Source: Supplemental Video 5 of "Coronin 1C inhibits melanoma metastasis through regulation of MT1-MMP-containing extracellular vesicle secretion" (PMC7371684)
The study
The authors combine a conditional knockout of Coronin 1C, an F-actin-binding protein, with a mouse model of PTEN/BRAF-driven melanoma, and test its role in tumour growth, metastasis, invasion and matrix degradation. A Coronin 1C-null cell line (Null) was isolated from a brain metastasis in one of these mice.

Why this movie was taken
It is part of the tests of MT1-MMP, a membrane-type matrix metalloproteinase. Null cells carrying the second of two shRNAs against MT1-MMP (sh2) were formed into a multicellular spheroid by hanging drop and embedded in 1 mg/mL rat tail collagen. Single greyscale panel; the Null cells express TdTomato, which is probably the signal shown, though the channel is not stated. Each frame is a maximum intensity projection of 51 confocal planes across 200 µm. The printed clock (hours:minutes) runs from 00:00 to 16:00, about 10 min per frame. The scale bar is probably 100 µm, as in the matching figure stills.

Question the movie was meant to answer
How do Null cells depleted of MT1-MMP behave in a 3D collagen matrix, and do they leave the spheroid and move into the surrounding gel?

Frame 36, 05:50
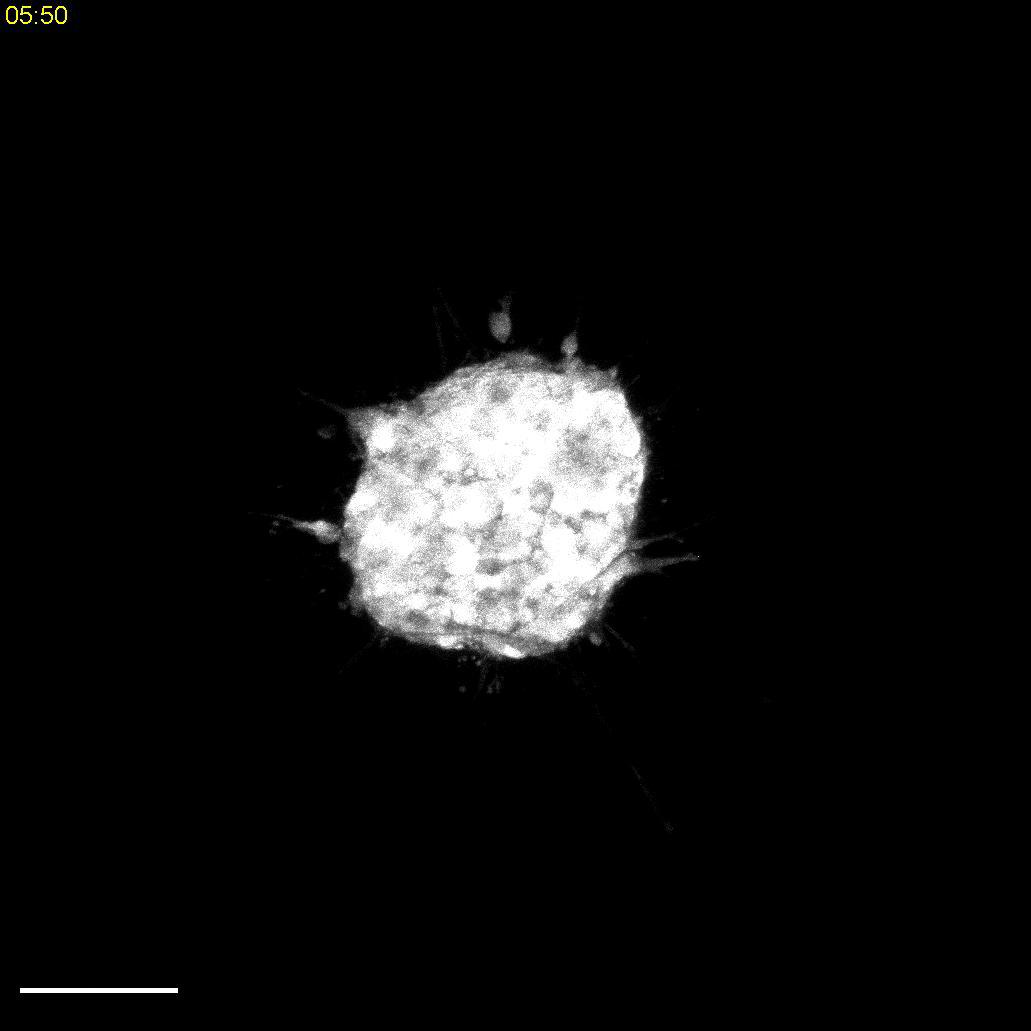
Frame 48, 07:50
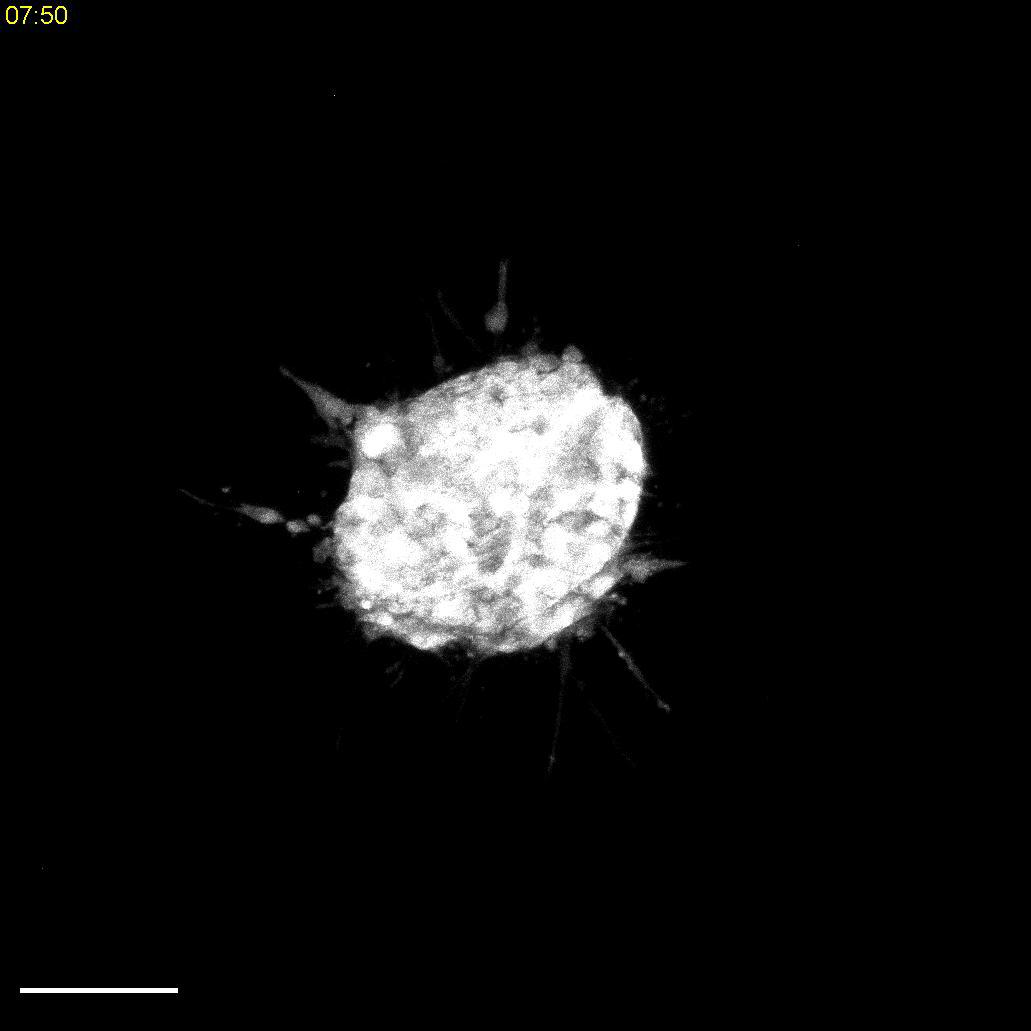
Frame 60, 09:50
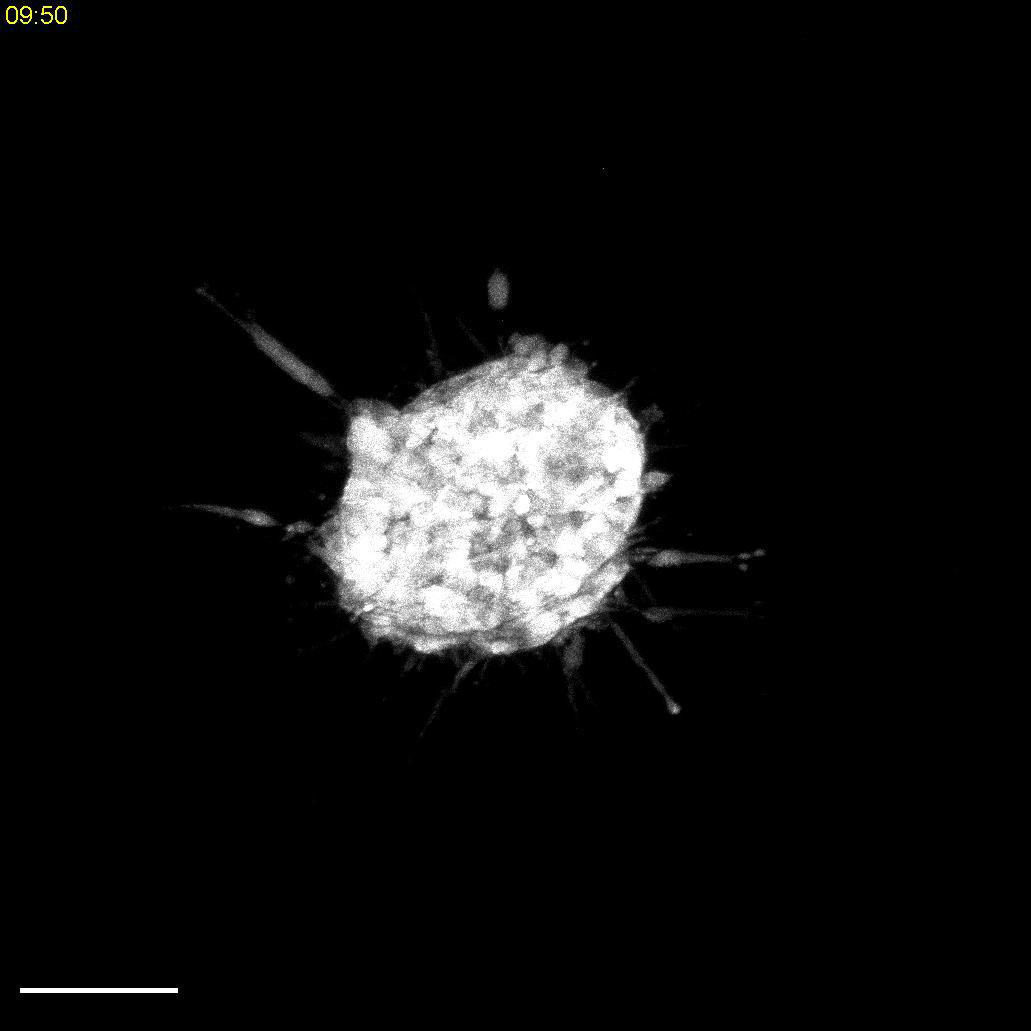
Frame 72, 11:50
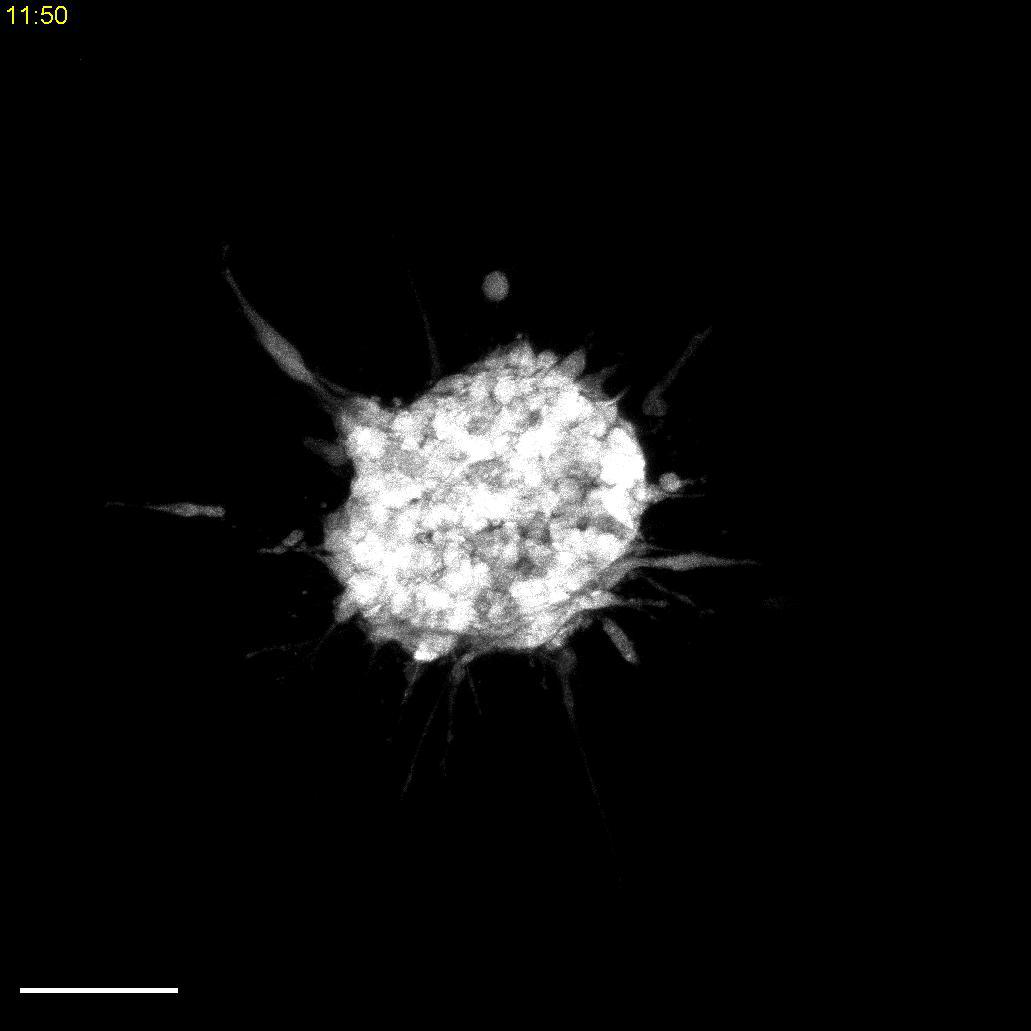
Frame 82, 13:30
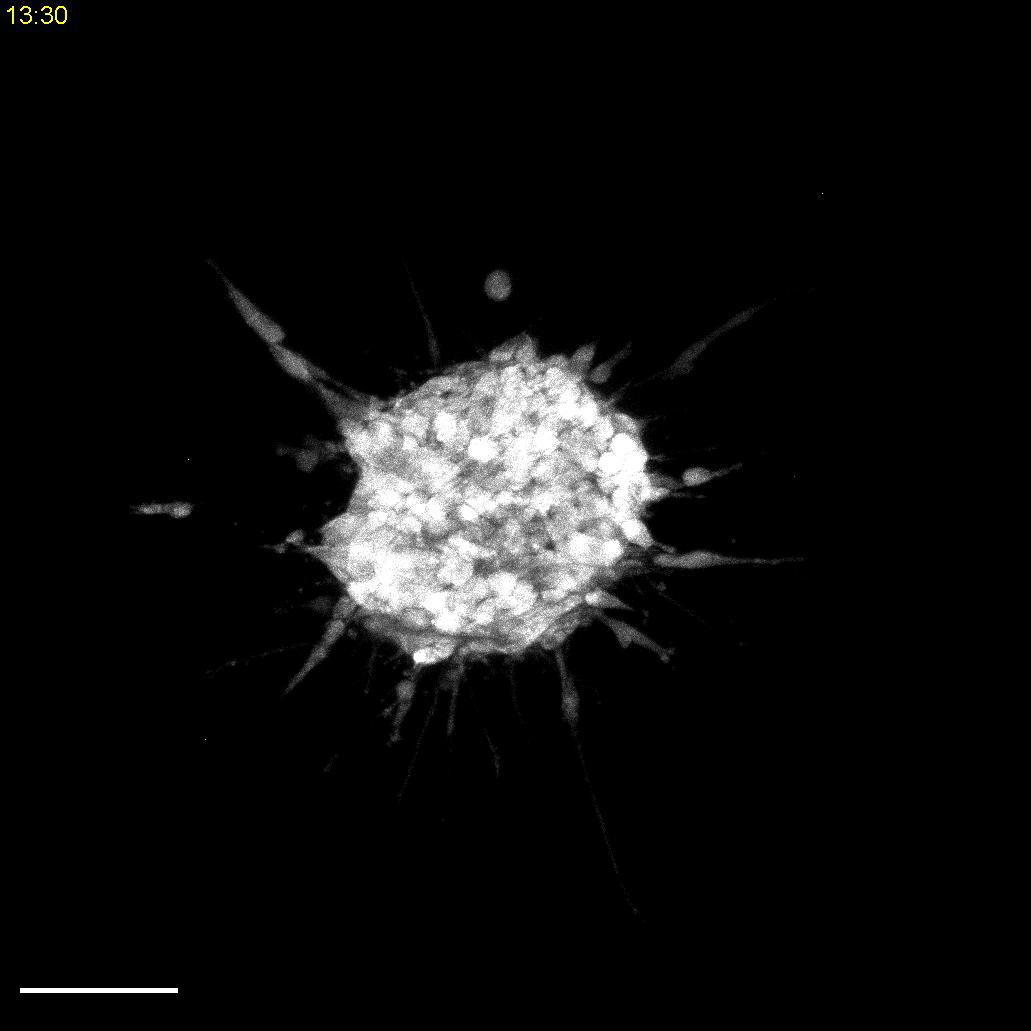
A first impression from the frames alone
One process with a swollen tip extends, collapses and regrows along nearly the same line, then gives way to a thick cell. From about 06:20 one straight process carries a bright knob at its far end, wider than its shaft, unlike the tapering processes elsewhere. It lost about 50 µm within ten minutes near 09:10-09:20, regrew past its earlier reach by 10:00, and lost about 60 µm again at 10:20-10:30. A short thick cell then occupied its base. Regrowth in nearly the same direction suggests a remembered track, such as a fibre or a loosened channel. A load-and-fail cycle is a guess: the tip grips, actomyosin tension builds, grip fails. The knob could be a growth-cone-like tip, trapped cytoplasm, or a retraction bulb. Two collapses are too few to call it periodic.

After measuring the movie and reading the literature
Melanoma cell arm grows slowly, collapses, regrows longer
In one melanoma cell cluster in collagen, one long arm grew steadily and shortened abruptly seven times in about four hours, usually reaching farther the next time, and then stayed short with a thick cell at its base.

The tests that would settle the cause (collagen recoil, adhesion, myosin inhibition, depth tracking) cannot be run on this movie. What follows is the behaviour of one arm of one spheroid.

The arm is real, and richer than reported. A straight, knob-tipped process leaves the lower right of the spheroid, and its kymograph is a sawtooth. The tip advances about 11 µm per 10 min and then drops back, seven times between 06:20 and 10:30. Two of the seven drops exceed 50 µm; the smallest are 8 and 12 µm. Intervals run from 20 to 70 min, with no clear period. The peak reach rises in five of six successive pairs, from 68 to 111 µm. These values hold at three detection thresholds and fail at a fourth that loses the thin shaft.

It is very probably one arm of one cell. Growth between drops is smooth, and projected signal never falls by more than 7% in the seven drops. It rose by 25 and 32% in two of them, so it is not a measure of volume. Signal in the arm roughly tripled before the last collapse and is similar in the thick cell that remains. I infer that the cell's body entered the arm, rather than a new cell taking its place.

Load-and-fail is possible but untested. A speck on the same line moved 36 µm toward the spheroid, but mostly before the arm existed, so it shows gel drawn in by the spheroid and not by this arm. Active retraction would look the same. A remembered track is not established: the bearing wanders over 51-66°, and a straight arm from a fixed base regrows along a similar line anyway. The swelling is there during growth, so it is not only a retraction bulb.

The full pattern appears in none of the four other movies. Weaker cycles appear in two, one of them Coronin 1C-overexpressing cells, and none of eight other tracks keeps the fast-down shape. Nothing ties the behaviour to MT1-MMP loss. Synchrony with other arms is not shown.

The paper measures invasion speed, not these cycles. Its Fig. 7e calls this spheroid sh1 while the video title says sh2, and Video 4 is swapped likewise. Spheroid arms that extend, retract and pull collagen are already published (PMC10605924). What is left is a well-resolved sawtooth in one arm: a new case of a known kind.

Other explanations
1. Active retraction (Rho/Rac or microtubule switching) without grip failure: about 40%. The movie cannot separate it from load-and-fail.
2. Different processes in turn at one site: about 8%. Against: signal never lost by more than 7% in 7 of 7 drops. For: bearing wanders by up to 15°.
3. Tip leaving the imaged depth: about 4%. Against: signal kept, and the shortened arm still ends in a knob or fork (frames 57, 58, 64).
4. Remembered track (fibre or channel): cannot tell. An arm from a fixed base regrows along a similar line anyway; bearings differ by up to 15°.
5. Spheroid-wide force oscillation: about 10%. Synchrony tested on 4 other tracks of this movie: step correlations 0.28, 0.28, -0.17, -0.22; circular-shift p 0.04, 0.04, 0.84, 0.80. Two weak positives of four, uncorrected: not shown, not excluded.
6. Knob as retraction bulb only: against, since it is present during growth (frames 41, 46, 60-62). Split ends in frames 39, 42, 53 and 58 fit a branching tip. Trapped cytoplasm is not excluded.

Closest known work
PMC10605924 (opened), the nearest: cancer spheroids with basement membrane in collagen send out arms 30-100 µm long and 2-4 µm wide that extend and retract at about 21-25 µm/h, pull collagen inward and precede cell exit. Same: size, setting, cycling. Differs: carcinoma cells, about three times slower on average; retraction is followed by new extensions. Left as new: the sawtooth of one arm, peaks that lengthen, and single-frame 50-60 µm drops.
PMC9395190 (opened): 3T3 cells in cell-derived matrix; contraction-extension cycles of about 5-11 min linked to detachment, stick-slip suggested; nucleus-free fragments reverse every 36 min. Same idea, single cells, smaller scale.
PMC2764386 (opened): fibroblasts extend and retract on the spot and contract collagen. General behaviour only.
PMC4589685 (opened): at 1 mg/mL collagen an MMP inhibitor only halves invasion distance; protrusions follow fibre alignment. No cycles in the passages read.
PMC13738475 (opened, abstract only): fibroblast spheroids show force oscillations about every 30 min. Similar interval; force, not arm length.

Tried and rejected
First automatic tip trackers lost the thin shaft at frames 34, 39, 43 and 63; replaced in a check. The strict collapse detector missed frame 63; the looser one finds 39, 56 and 63 but includes false events. Event rates between genotypes were not compared (crowding, 10-18 min frames, display scaling differ). Periodicity: not supported. Fast-down skew in other tracks: of 8 others, the only one below -1 (main 176°, -2.18) owed it to one 84 µm step; without that step skew is +0.37, and by eye the step is a cell already detached from the spheroid, a tracking artefact, although its own front process also shortens at 52-53 and 73-74. Two crops missed that cell. Recoil of a side speck: uninformative.

